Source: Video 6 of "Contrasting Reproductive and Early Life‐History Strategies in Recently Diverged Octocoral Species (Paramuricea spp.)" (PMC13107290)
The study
The authors keep colonies of two colour morphs of Paramuricea sp. (yellow and purple), caught as fishing bycatch off southwestern Portugal, in separate tanks at about 15-16 °C. They collect the offspring, rear them in batches and compare development, larval shape, behaviour and settlement.

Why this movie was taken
It is part of the description of larval behaviour, and shows larvae of the purple morph only. There is no experimental treatment and no fluorescent marker is mentioned; the colours appear to be the natural colours of the larvae. It is a single view on a dark background. The larval age, frame interval and playback speed are not given for this movie. The behaviour recordings in the paper used a shallow 10 × 10 × 1 cm box, but whether this clip is one of them is unsure. The printed scale bar reads 200 pixel, with no length in µm. The paper does not identify the pale particles around the larvae.

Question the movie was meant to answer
How do larvae of the purple morph move, if at all, and what are their body shape and orientation as they do so?

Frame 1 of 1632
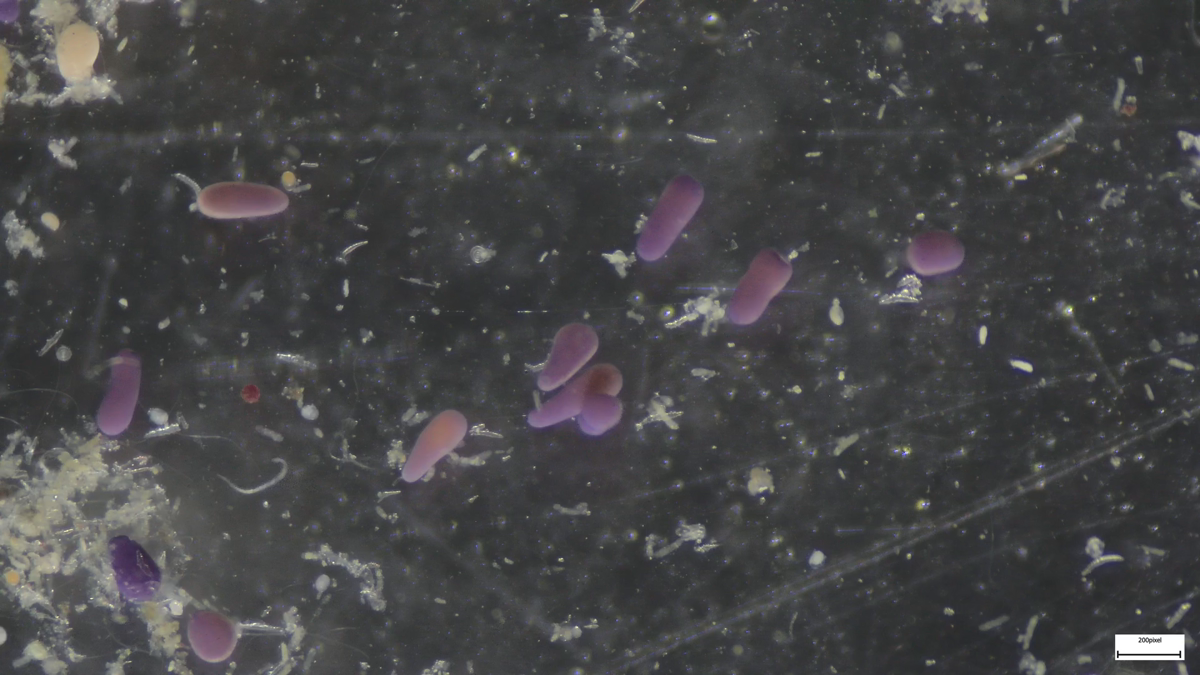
These are planulae, the larvae of a cnidarian that must find a place to settle and become a polyp. In other octocorals, a planula is a two-layered body: an outer ciliated epithelium drives it through the water, while inner tissue holds maternal yolk, so it can travel without feeding. Beating cilia typically push the broader aboral end forward, and contractile epithelial cells can lengthen, bend or shorten the body. The movie asks whether purple-morph larvae use this machinery, and with what shape and orientation.

About ten larvae are scattered among unidentified particles, already with a clear long axis in most: some are smooth rods, others clubs with one swollen and one tapered end, as in the central group, where two bodies overlap. That taper fits an aboral-oral polarity, but only travel direction can show which end leads. The long axes point in different directions, so no shared heading is evident. A few shorter, rounder individuals could be contracted, less developed or seen end-on. Pigmentation also varies between larvae, perhaps reflecting yolk content or age. The dark, irregular body in the debris may be a degenerating larva, though this is a guess. Cilia are not resolved, and one frame cannot distinguish swimming from resting.

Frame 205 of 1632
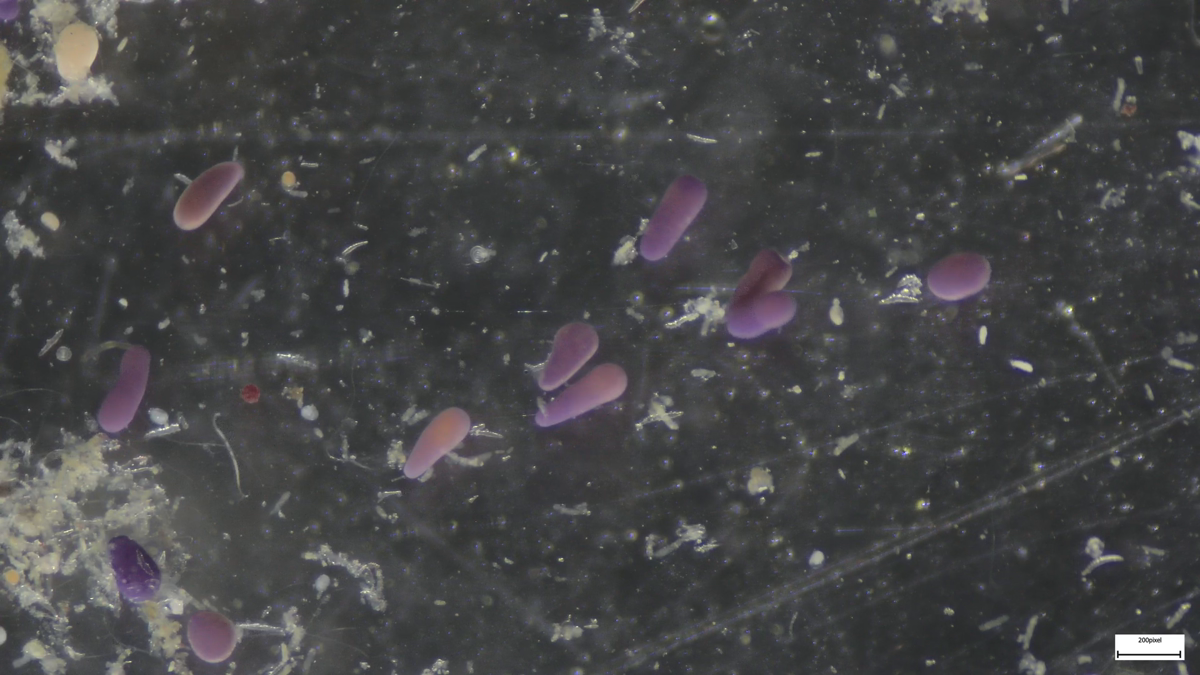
Purple-morph larvae do swim, but only some are moving here. One larva leaves the central group and travels about two body lengths to cross over a stationary neighbour, while nearby particles stay put, so it is probably propelled by its own cilia rather than carried by a current. On the way its outline goes from short and rounded to elongated, then shortens again as it turns over the neighbour. This fits a body pitching in the water, although contraction could contribute. The dark patch it brings to the neighbour is probably its shadow, placing it above the floor; the similar patch in the first frame was likely shadow too, not pigment.

Two other larvae turn strongly with little travel. The upper-left larva swings its long axis by nearly 50° and slides about 0.4 of its length across the pale rod beside it. The rounder larva on the right turns through slightly more than half a revolution, its outline shortest partway round, which supports a tilted, partly end-on body. The larva near the debris at far left pivots by only a few degrees. Most other rods and clubs hold position, perhaps resting on the floor. Which end leads remains unclear. The thin thread bending near the debris is probably a worm, not a larva.

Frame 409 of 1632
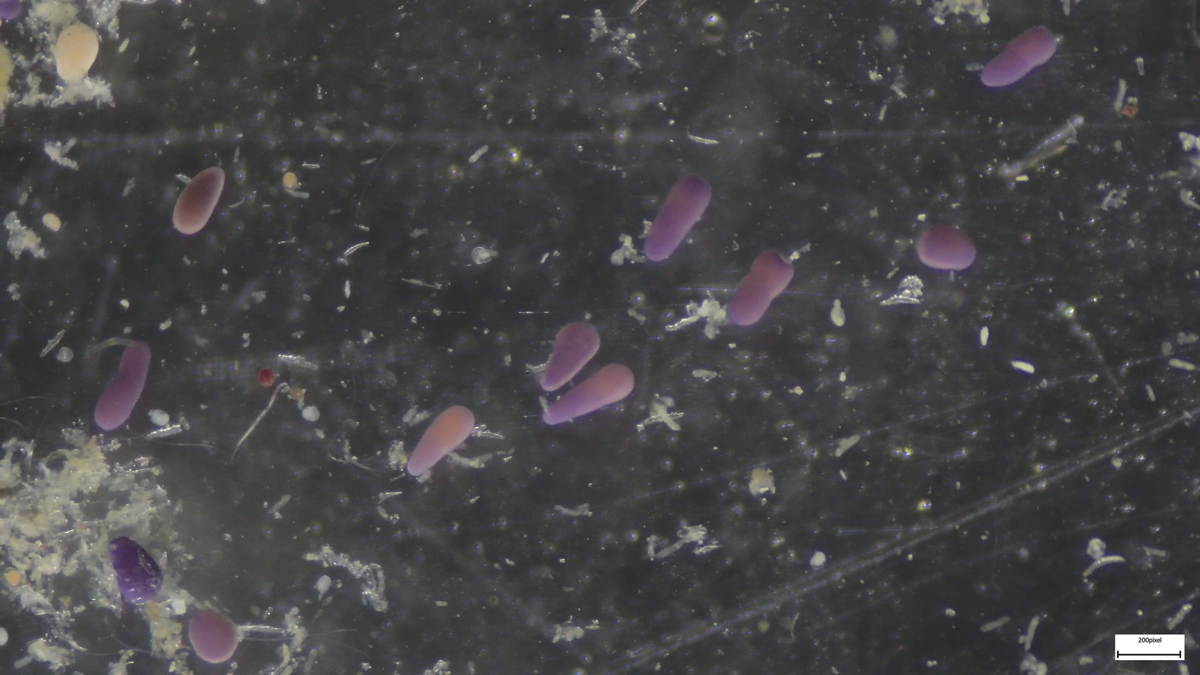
The swimmer now shows how a purple-morph larva moves: it leaves its neighbour and covers roughly four to five body lengths, at least twice as far as in the previous interval, while most nearby larvae and particles hold still. Its path weaves, with the body swinging between steep and shallow headings and its outline shortening and lengthening about once per 100 frames. That rhythm fits a corkscrew course, typical when cilia also roll the body, though roll is not resolved. The leading end looks slightly broader, which supports aboral-end-forward swimming. The dark patch on the neighbour disappears as the swimmer leaves, confirming a shadow.

The rounder larva on the right turns steadily in the same sense through a further 140° or so, while its centre follows a curved path of about two-thirds of a typical larval length. Its long axis stays close to the direction of travel, with the same end in front, so it is probably swimming in a tight circle under uneven ciliary thrust, not spinning about a fixed end. The upper-left larva pivots by about 15° and its outline shortens without widening, as if one end is rising. The remaining rods and clubs barely shift, so locomotion stays unevenly shared.

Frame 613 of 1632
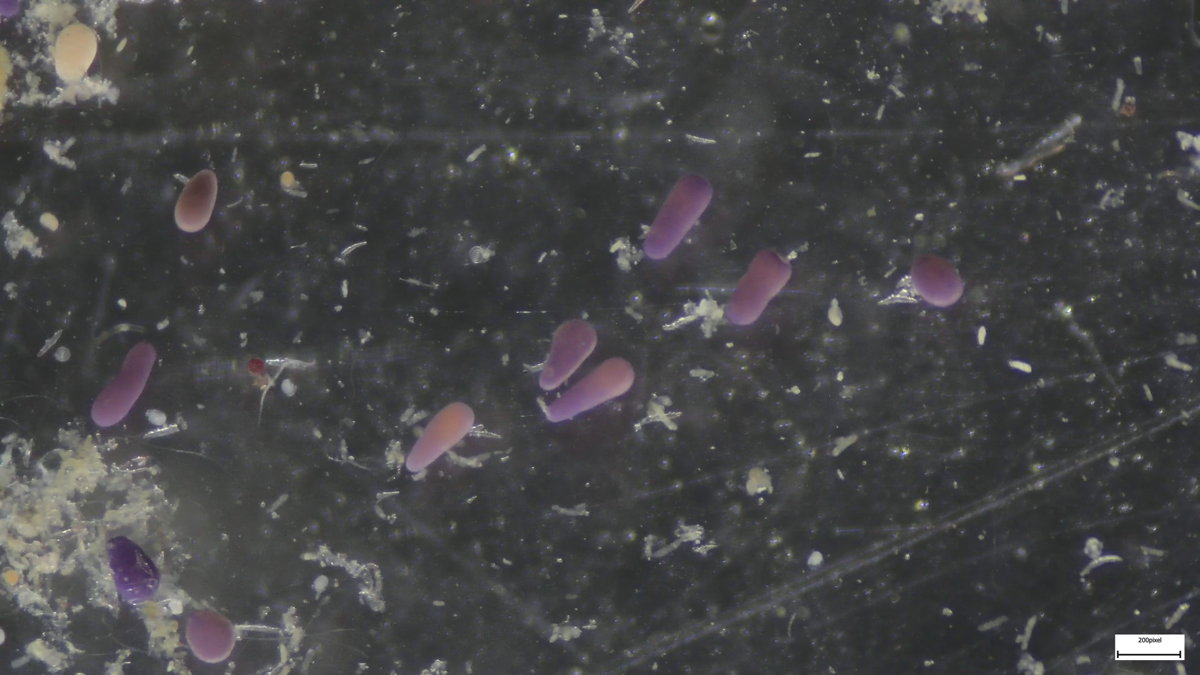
The travelling larva swims out of view by about frame 505, swinging to a steep heading as it goes, so its path can no longer be followed. What remains is mostly turning. The rounder larva beside the branched particle turns through about another 150° in the same sense and at a similar pace. Its centre follows a shallow arc of about half a body length, onto the particle and then along it. Its body still points roughly along its path with the same end leading, and the path now bends round into a loop only about half a typical larval length across, so tight circular swimming explains it better than swivelling on one end. A tiny loose particle passes beneath this larva and is carried round its flank, sometimes clear of the body. That probably reveals the current driven by its unresolved cilia, and puts at least part of the body off the floor. Contact with the branched particle could be exploratory, but this movie gives no evidence of attachment.

The upper-left larva rotates slightly toward upright and looks shorter at nearly the same width, which suggests a steeper tilt. The larva near the debris pivots by only a few degrees. The other rods and clubs keep their outlines and places, so no strong shape change is seen. The thread-like animal coils actively, supporting the worm reading.

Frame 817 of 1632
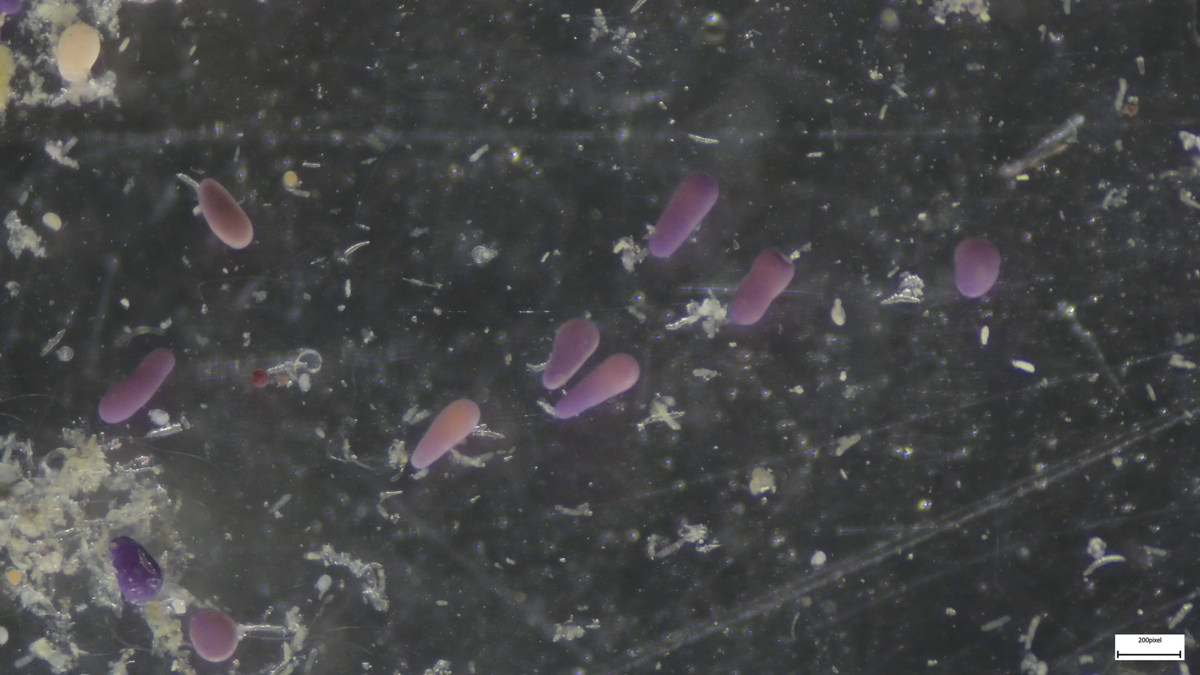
Pivoting still dominates, and the upper-left larva now shows it best. Its darker upper end stays almost in place beside a small pale rod while the paler end sweeps through about 50°, slowly at first and then somewhat faster. Thrust from its cilia is probably turning it about a dragging or lightly held end, though adhesion is not shown. Its outline also grows about a fifth longer while its width stays the same. A stretching body should narrow, so a tilted body settling flatter is the likelier explanation, though a single view cannot prove it.

The rounder larva on the right keeps turning in the same sense, through roughly a third of a revolution, and moves about half a typical larval length clear of the branched particle as its circling path carries it on. Its contact was therefore temporary, which argues against attachment. The larva near the debris turns modestly the opposite way, so one rotating current is an unlikely explanation. The central rods and clubs keep their shapes and positions among the particles, apparently resting.

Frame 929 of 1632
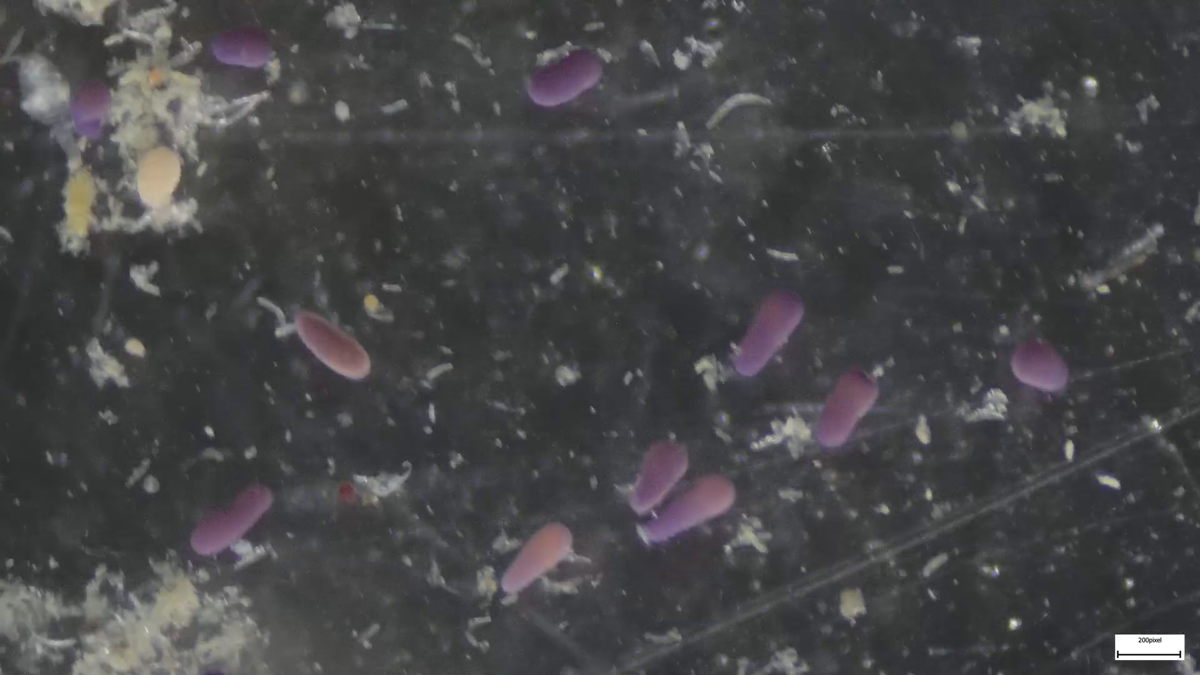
The larvae keep turning slowly without travelling far. The large displacement late in the interval is not swimming, because larvae and debris all shift together when the dish or view moves. Relative to nearby particles, the central rods and clubs hold their places and outlines, so they still appear to be resting.

The upper-left larva swings its paler end roughly another 15° while its other end stays beside the same pale rod. Its outline lengthens again at an unchanged width, back to nearly its starting length, which fits a body that tipped up and is now lying flat once more. The rounder right-hand larva turns by about 40° and shifts roughly a third of a typical larval length around the branched particle, continuing its tight circle, probably under weak, unbalanced ciliary thrust. Both change gradually before the view moves, supporting real activity.

The new view reveals more purple larvae, including a slightly curved one, but their movement cannot yet be judged. The worm sweeps and curls much faster than any larva turns, consistent with muscular bending.

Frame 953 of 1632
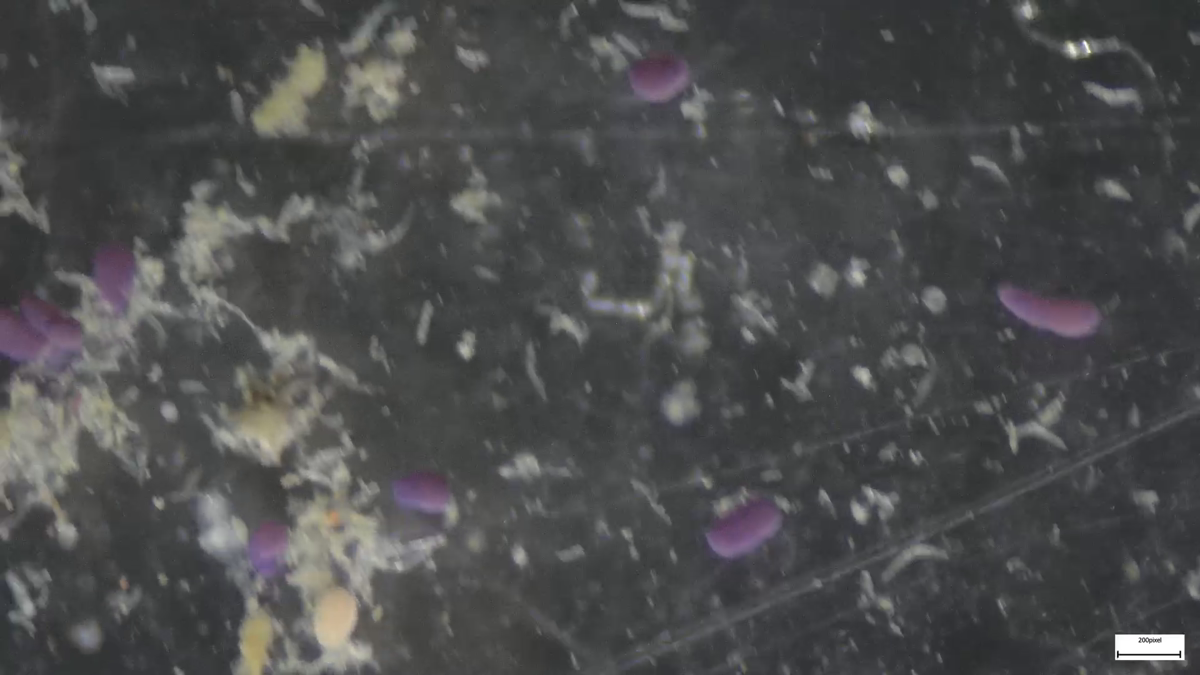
The larvae make no visible swimming progress here. Nearly all displacement comes from the dish being moved, fastest around frames 941–945. The larvae beside the debris and the isolated rod keep their spacing from neighbouring particles, so they are probably resting on the floor or hovering very near it.

A curved larva enters view, long and slender with one slightly narrower end. Its long axis rocks back and forth by a few tens of degrees but ends near its starting angle, in the same place relative to a branched particle. Because this coincides with the dish movement, stirred water probably rocks a loosely resting body, though ciliary thrust is possible. Its bend could reflect contraction along one side, but it persists without driving travel.

Several larvae also lie among debris, two or more overlapping; passive collection is as plausible as attraction.

The long scratches stay fixed while larvae and debris shift, so they belong to a surface outside the moving dish, not its floor.

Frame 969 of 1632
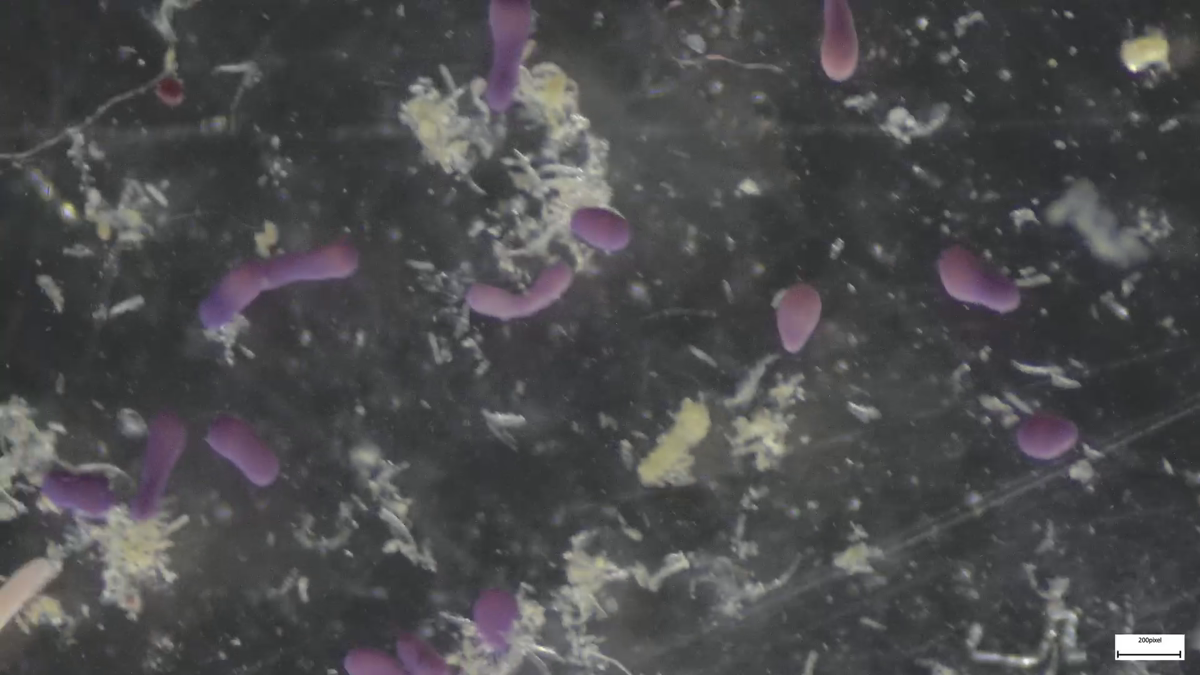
The larvae are still carried by the moving dish, most quickly around frames 958–964, and none makes visible swimming progress of its own. The curved, oval and pear-shaped larvae keep their spacing from the same yellowish debris while crossing the view together. The pear-shaped larva's axis leans one way during the fastest phase, then swings to the other, probably because stirred water rocks a loosely resting body, though blur exaggerates its outline.

The newly visible larvae show how varied the body form is: short ovals, smooth rods, clubs and a gently bent crescent. This could reflect viewing tilt, age or differing contraction; no single larva is seen changing from one form to another. The long, kinked body may be two larvae overlapping end to end. Two clubs lie with their tapered ends on debris. If the broader end is aboral, as in other octocorals, where that end usually attaches, this looks more like resting or entanglement than settlement.

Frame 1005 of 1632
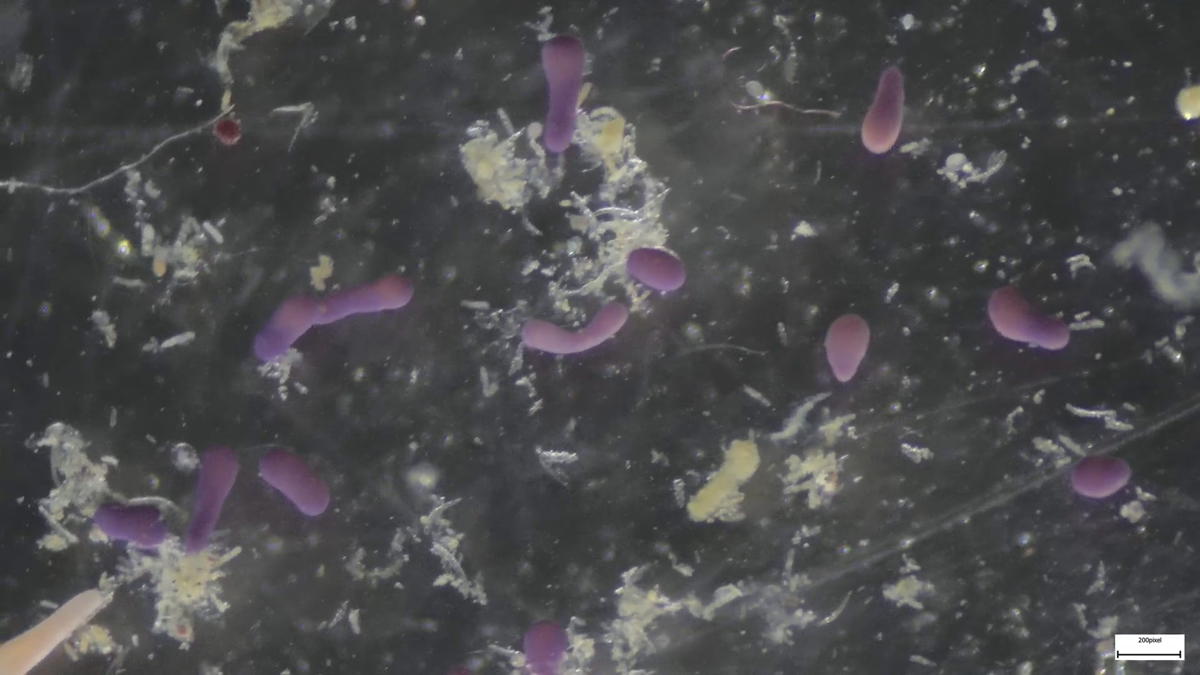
One larva is now probably making headway of its own, with its broader end leading. The club-shaped larva at the upper right slips about a third of its length past the neighbouring branched debris, gradually and mostly after frame 975, while its axis swings by roughly 10–15°. Its path runs close to its own long axis. A slow glide that continues after the fastest dish movement fits ciliary thrust and adds modest support for aboral-end-forward swimming, although residual water motion could contribute.

Most other larvae still move only with the dish. The crescent-shaped larva keeps its bend, length and place beside the oval one, so its curvature looks like a held posture, not an active bending stroke. The larva at far right goes from nearly straight to noticeably curved without leaving its debris. It may be contracting along one side, or an already curved body may be rolling. The two clubs with tapered ends on debris remain in contact, consistent with resting or entanglement.

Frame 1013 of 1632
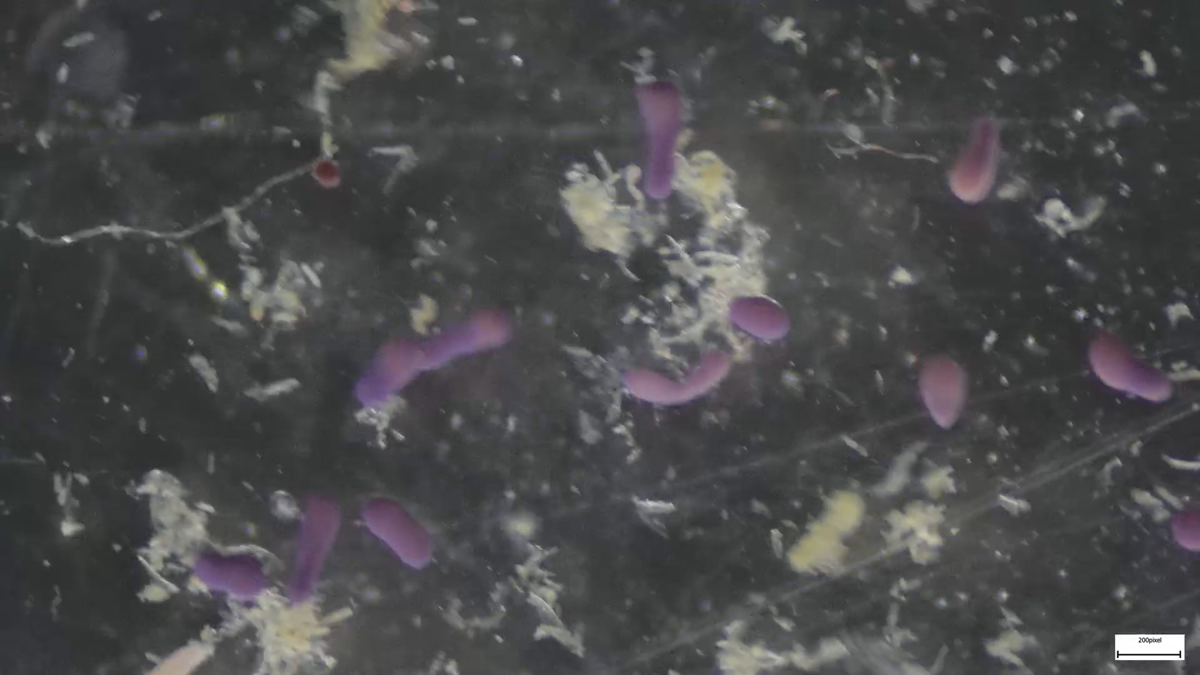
The larvae make no clear swimming progress over these few frames; the dish is moved again, faster after about frame 1008, and carries nearly all of them with it. The oval, the crescent and the clubs touching debris keep their spacing from nearby particles, so they probably rest on the floor or are lightly held by the debris. The crescent also keeps its bend through this jolt, supporting a held posture over an active stroke.

Two larvae respond differently. The upper-right club lags its branched debris by roughly a tenth of its length, and the pear-shaped larva lags slightly too, probably because they are loosely suspended or barely touching the floor and the water follows the dish with a delay. The club slips mainly sideways, across its long axis, as its tilt changes by less than 10°. That looks like drag, and differs from its earlier slow glide along its own axis, so the jolt neither strengthens nor weakens the case for broader-end-first swimming.

